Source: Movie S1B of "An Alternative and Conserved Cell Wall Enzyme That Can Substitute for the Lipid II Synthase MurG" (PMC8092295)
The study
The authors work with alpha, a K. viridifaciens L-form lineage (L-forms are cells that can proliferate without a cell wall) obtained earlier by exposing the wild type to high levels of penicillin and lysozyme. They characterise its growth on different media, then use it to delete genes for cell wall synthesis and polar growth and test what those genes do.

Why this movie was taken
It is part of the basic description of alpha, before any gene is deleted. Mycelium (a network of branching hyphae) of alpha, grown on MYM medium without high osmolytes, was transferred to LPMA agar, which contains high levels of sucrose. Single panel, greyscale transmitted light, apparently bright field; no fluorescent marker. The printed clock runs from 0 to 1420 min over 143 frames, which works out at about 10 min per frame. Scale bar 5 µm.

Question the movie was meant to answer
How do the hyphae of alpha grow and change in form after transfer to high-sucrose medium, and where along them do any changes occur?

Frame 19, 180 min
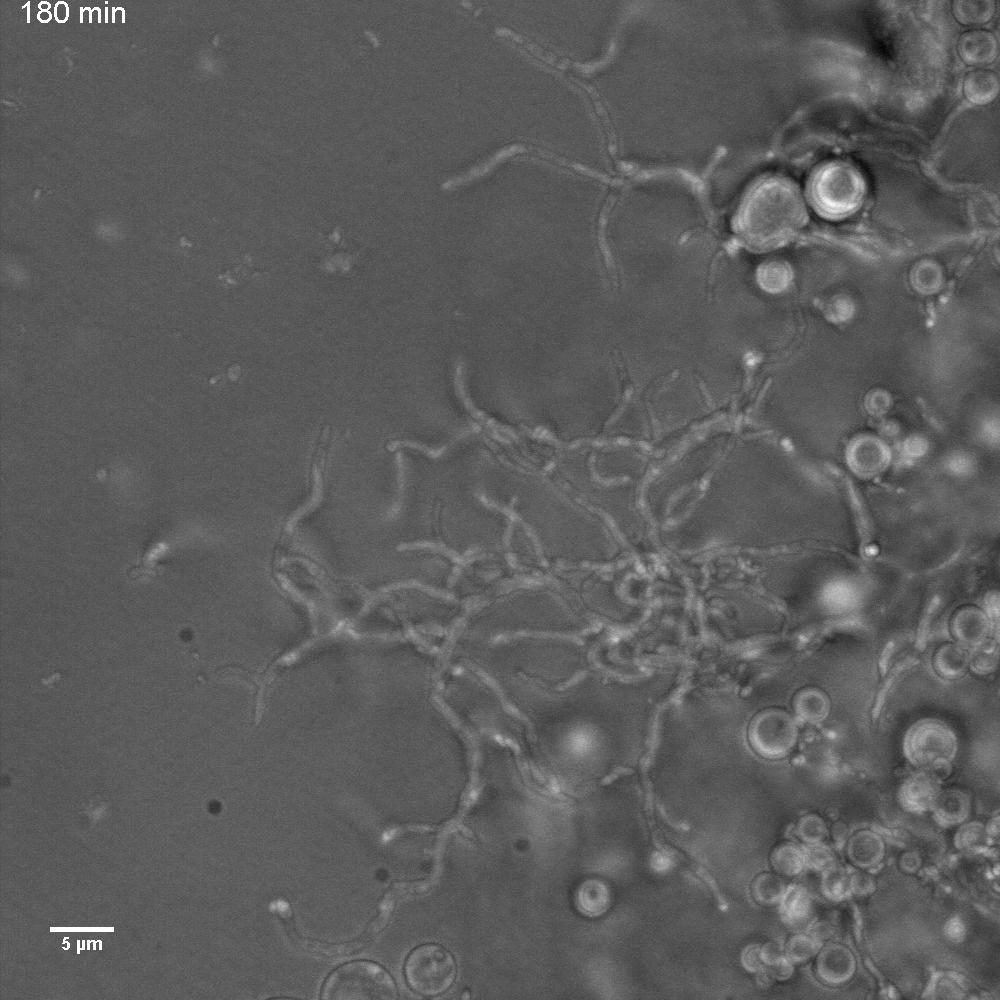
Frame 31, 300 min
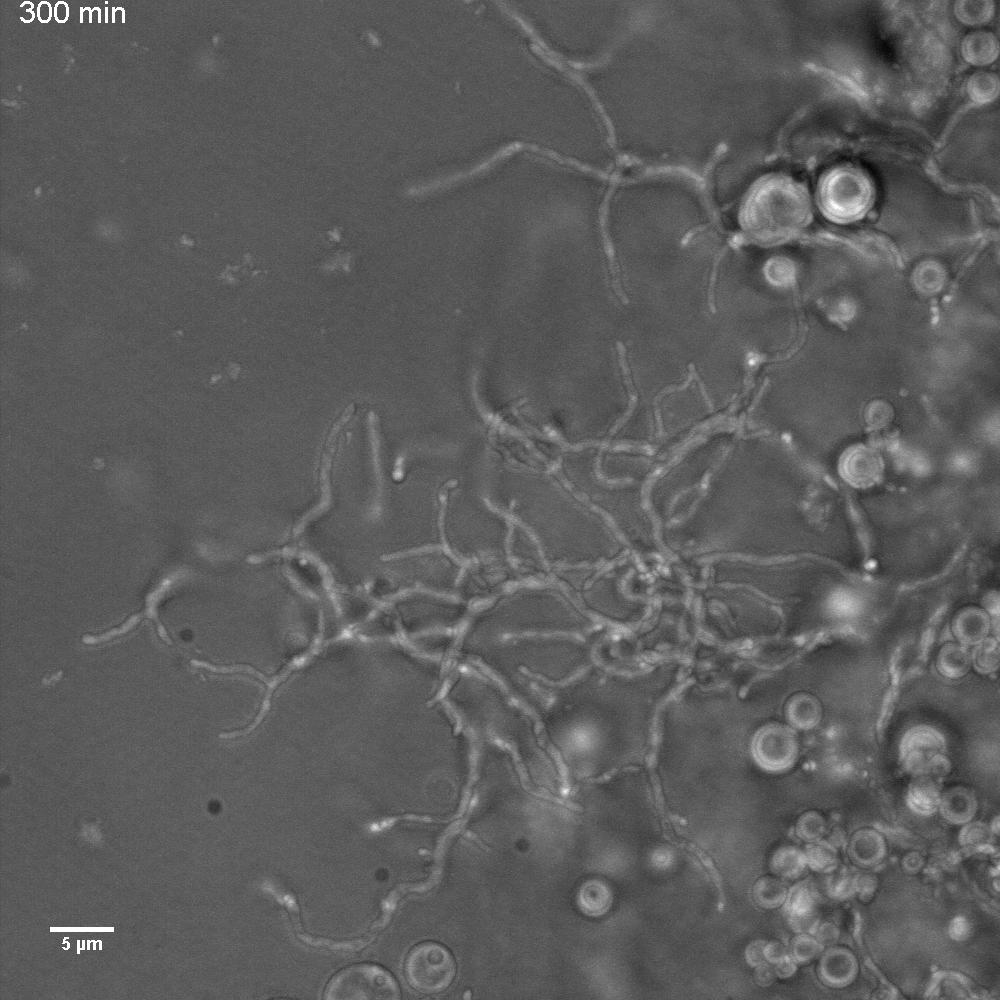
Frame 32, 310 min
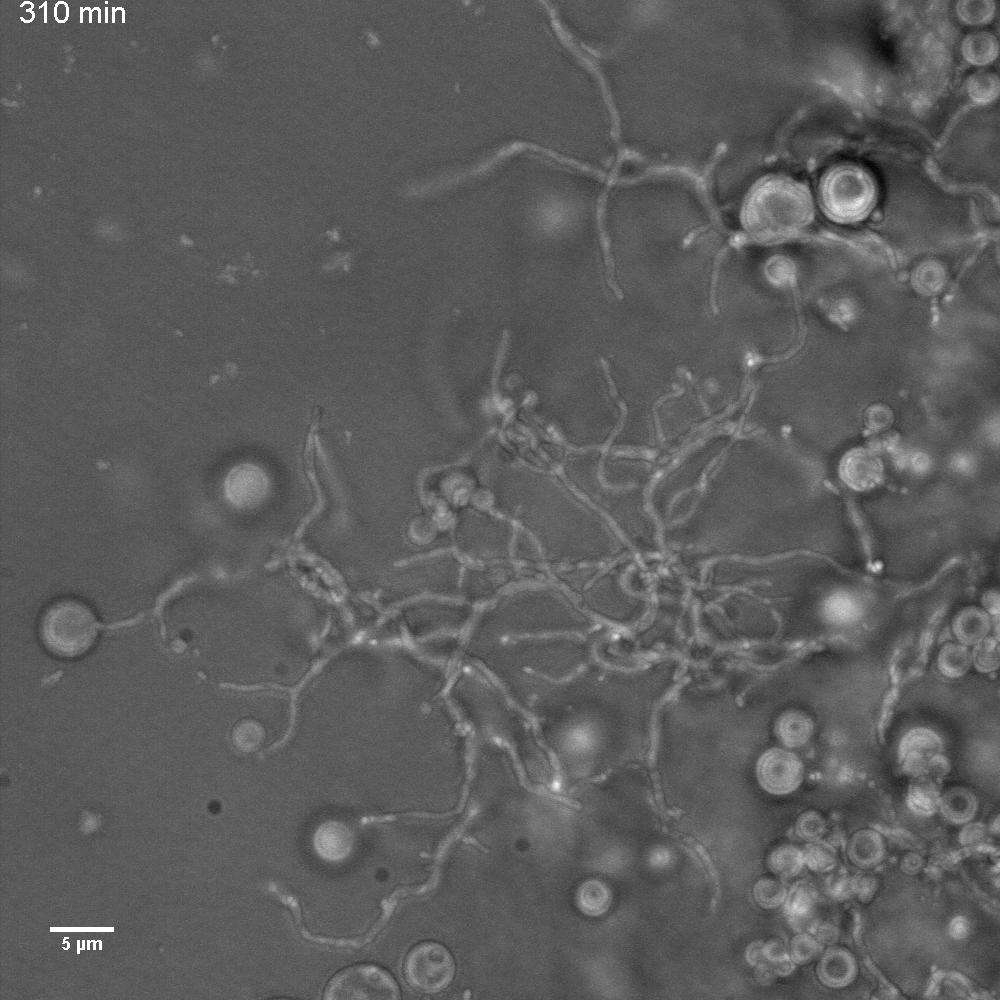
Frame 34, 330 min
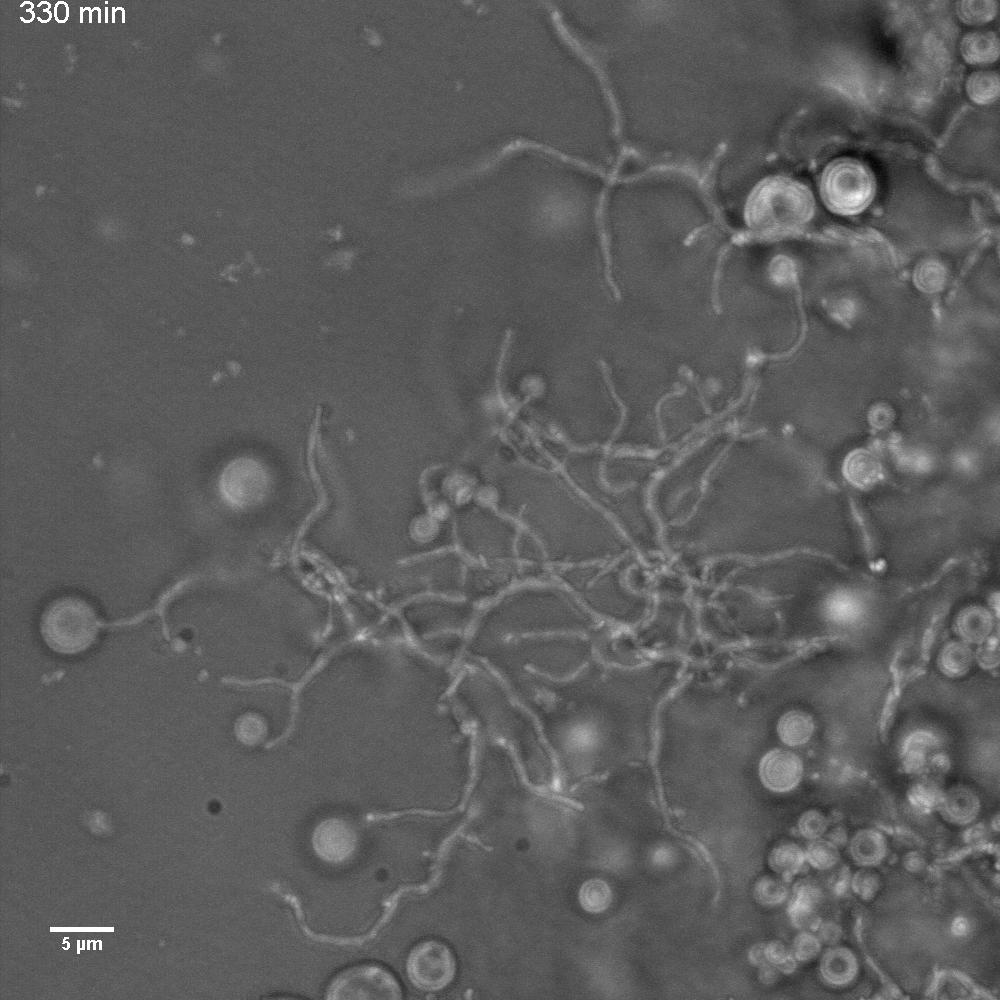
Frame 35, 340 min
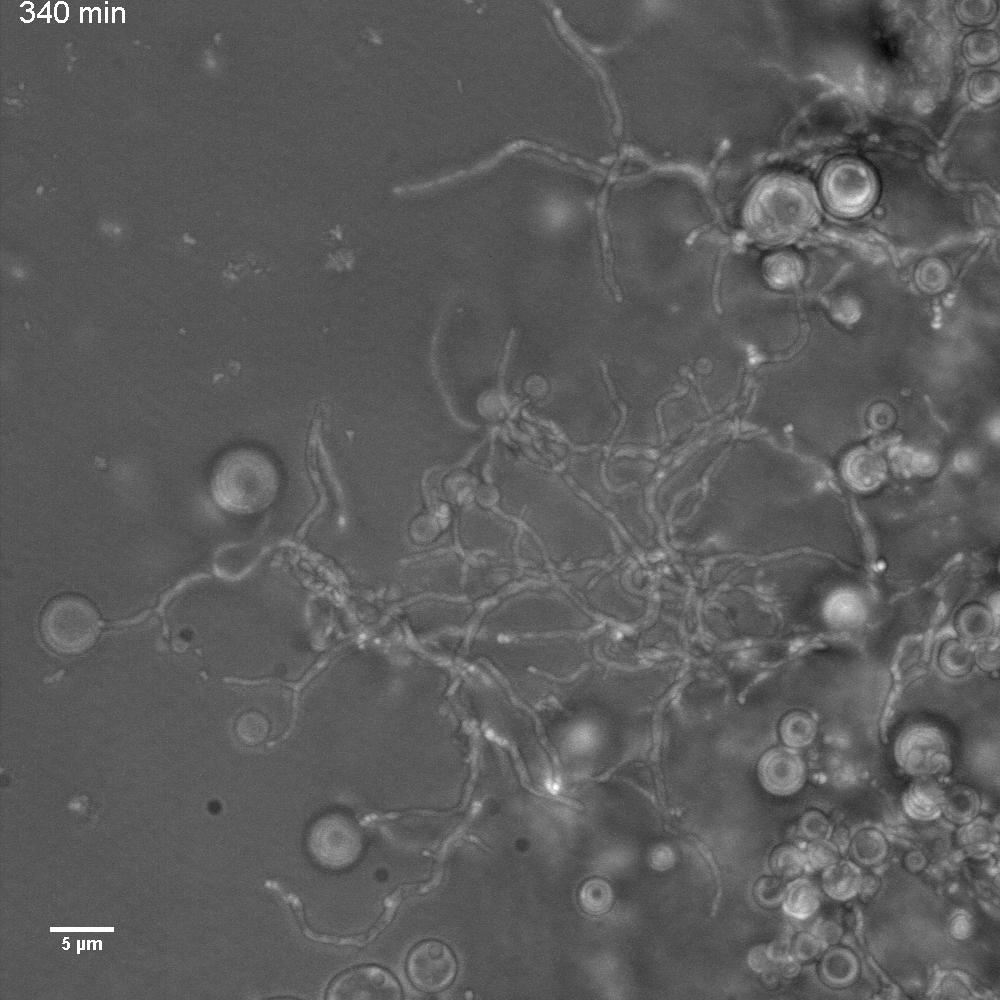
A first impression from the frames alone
Many separate hyphal ends release spheres within one 10-minute interval after five hours of tubular growth. Seen: several ends that were sharp, bare tubes at 300 min carry spheres up to about 4.5 µm at 310 min. Smaller bodies appear at the upper-left knot and at short branches. Later conversions come singly. Established: K. viridifaciens germlings under high osmolytes extrude wall-deficient cells at tips, so extrusion itself is expected. The near-synchrony across branches is not explained. Inference: a pressure, nutrient or mechanical change may have reached tips already close to wall failure, or connected hyphae may have shared a signal.

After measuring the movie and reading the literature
Several hyphal ends release spheres in one interval
In one mycelium, once, eight new wall-less spheres at about six sites appeared between two frames 10 minutes apart with no time missing from the movie, just as the mycelium shifted and drew inward; what caused it was not tested.

What made these hyphae burst together is untested: the order of events needs faster imaging with z-stacks and replicate fields, and the only other movie has no hyphae. What follows is one episode in one mycelium.

Mycelium of the L-form lineage alpha, moved to high sucrose, is known to push wall-less cells out of its tips. Here the central mycelium keeps tubular ends for 300 min; at 310 min eight new round bodies are present at about six sites, up to 53 µm apart and up to 4.2 µm across. At four of the six sites a bare end was in focus one frame earlier; at two the parent was out of plane. The same detector fires once in 29 earlier transitions, not on a free end, and finds one or two bodies in later intervals free of refocusing. The first reader's observation stands.

Time was probably not skipped. One hypha that does not extrude serves as a clock: about 3 px per frame before and 2.7 after, with lines meeting at 0.04 px.

From 290 to 310 min the mycelium shifts and draws inward, and two nearby free spheres are carried along, while debris and three other spheres stay. Sharpness also changes, with a reset at 340 min. A local physical disturbance acting on weakened ends is my best guess (0.45), but several results count against certainty: refocusing alone gives a similar moving fraction, inward motion also occurs at 40>41 without a burst, and an out-of-plane hypha moved strongly at 30>31, so early motion may be recoil.

A field-wide osmotic fall should swell older wall-less spheres. Of five, two were measured well and did not clearly swell; the others were focus-limited or unusable. A hypha 12 µm from the nearest new sphere grew on. A signal confined to the mycelium remains possible (about 0.13-0.15), though connectivity was never shown.

The paper says L-forms come from stalled tips. Of three extruding ends measured, two were still advancing until about 290 min and one was nearly still. A brief arrest inside the last interval cannot be excluded, and the clock hypha stalls later, so this qualifies the paper's wording without overturning it.

The paper shows only the first and last frames. The nearest known work describes single-tip extrusion after arrest in the wild type; turgor-driven release and bursting tips are also in print. I found no report of simultaneous release across a mycelium. This is a modest new case of known behaviour.

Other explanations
1) Coordination within one connected mycelium (shared pressure change, or released wall hydrolase or lysin), about 0.15. For: a hypha 12 µm from the nearest new sphere grew on (1 of 1 measured). Against: one breach should lower pressure and spare other ends (inference); connectivity was never shown.
2) Field-wide osmotic drop, about 0.1. Against: of 5 older spheres, 2 were measured well and read 3.75 to 3.79 and 3.70 to 3.66 µm from frame 31 to 32; a third read 3.85 to 3.76 and varied with focus; 2 were unusable. For: one of the good two rose 3.51 to 3.70 µm between 30 and 31, within its scatter of 3.47-3.74. Clock growth unchanged.
3) One local failure whose recoil tugged entangled neighbours and broke them, about 0.2. For: inward, tangled motion; out-of-plane hypha moving first. Against: order not resolved.
4) Missing time, splice or spheres entering focus, about 0.03. Against: clock; 4 of 6 ends in focus and bare at 31. For: focus did change around these frames.
5) Chance coincidence, about 0.07. Against: 8 bodies versus 1-2 in later positive intervals; bodies at one site are not independent, so the fair number is about 6.

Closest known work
Nearest: PMC6279842 (opened at search words): wild-type K. viridifaciens in hyperosmotic medium extrudes S-cells from tips after a transient arrest of extension (t=400 min). Same: species, tip site, osmolyte, delay of hours. Left as new: several ends of one mycelium within one 10-min interval, with displacement.
PMC9981463 (opened): Listeria endolysin punctures the wall and turgor drives L-form extrusion. Same: turgor-driven filling. Differs: rods, external enzyme.
PMC12585849 (opened): a DivIVA-min strain of this lineage shows frequent tip bursting. Differs: mutant; no synchrony in passages read.
PMC12402492 (opened): sucrose-induced wall-deficient cells in S. coelicolor, 13-min imaging from 48 h; no synchrony in passages read.
PMC9174709 (search opening only): phage causes rapid, near-complete wall shedding; many cells convert together.
PMC8092295 (source).

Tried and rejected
Hidden time gap: opposed by the tip clock. Hypo-osmotic change: 2 of 5 older spheres measurable with confidence, no clear swelling. Stage drift: shift about 0.2 px at 31>32, debris fixed. Repeats within the movie: 34>35 and 70>71 are mainly refocusing and 139>140 brings large spheres beside the left edge with a focus change; 0 usable replicates. Hyphal width loss: too focus-dependent, discarded. First tip tracker failed and was replaced. Claim that all extruding tips were growing: rejected, one of three was nearly still.

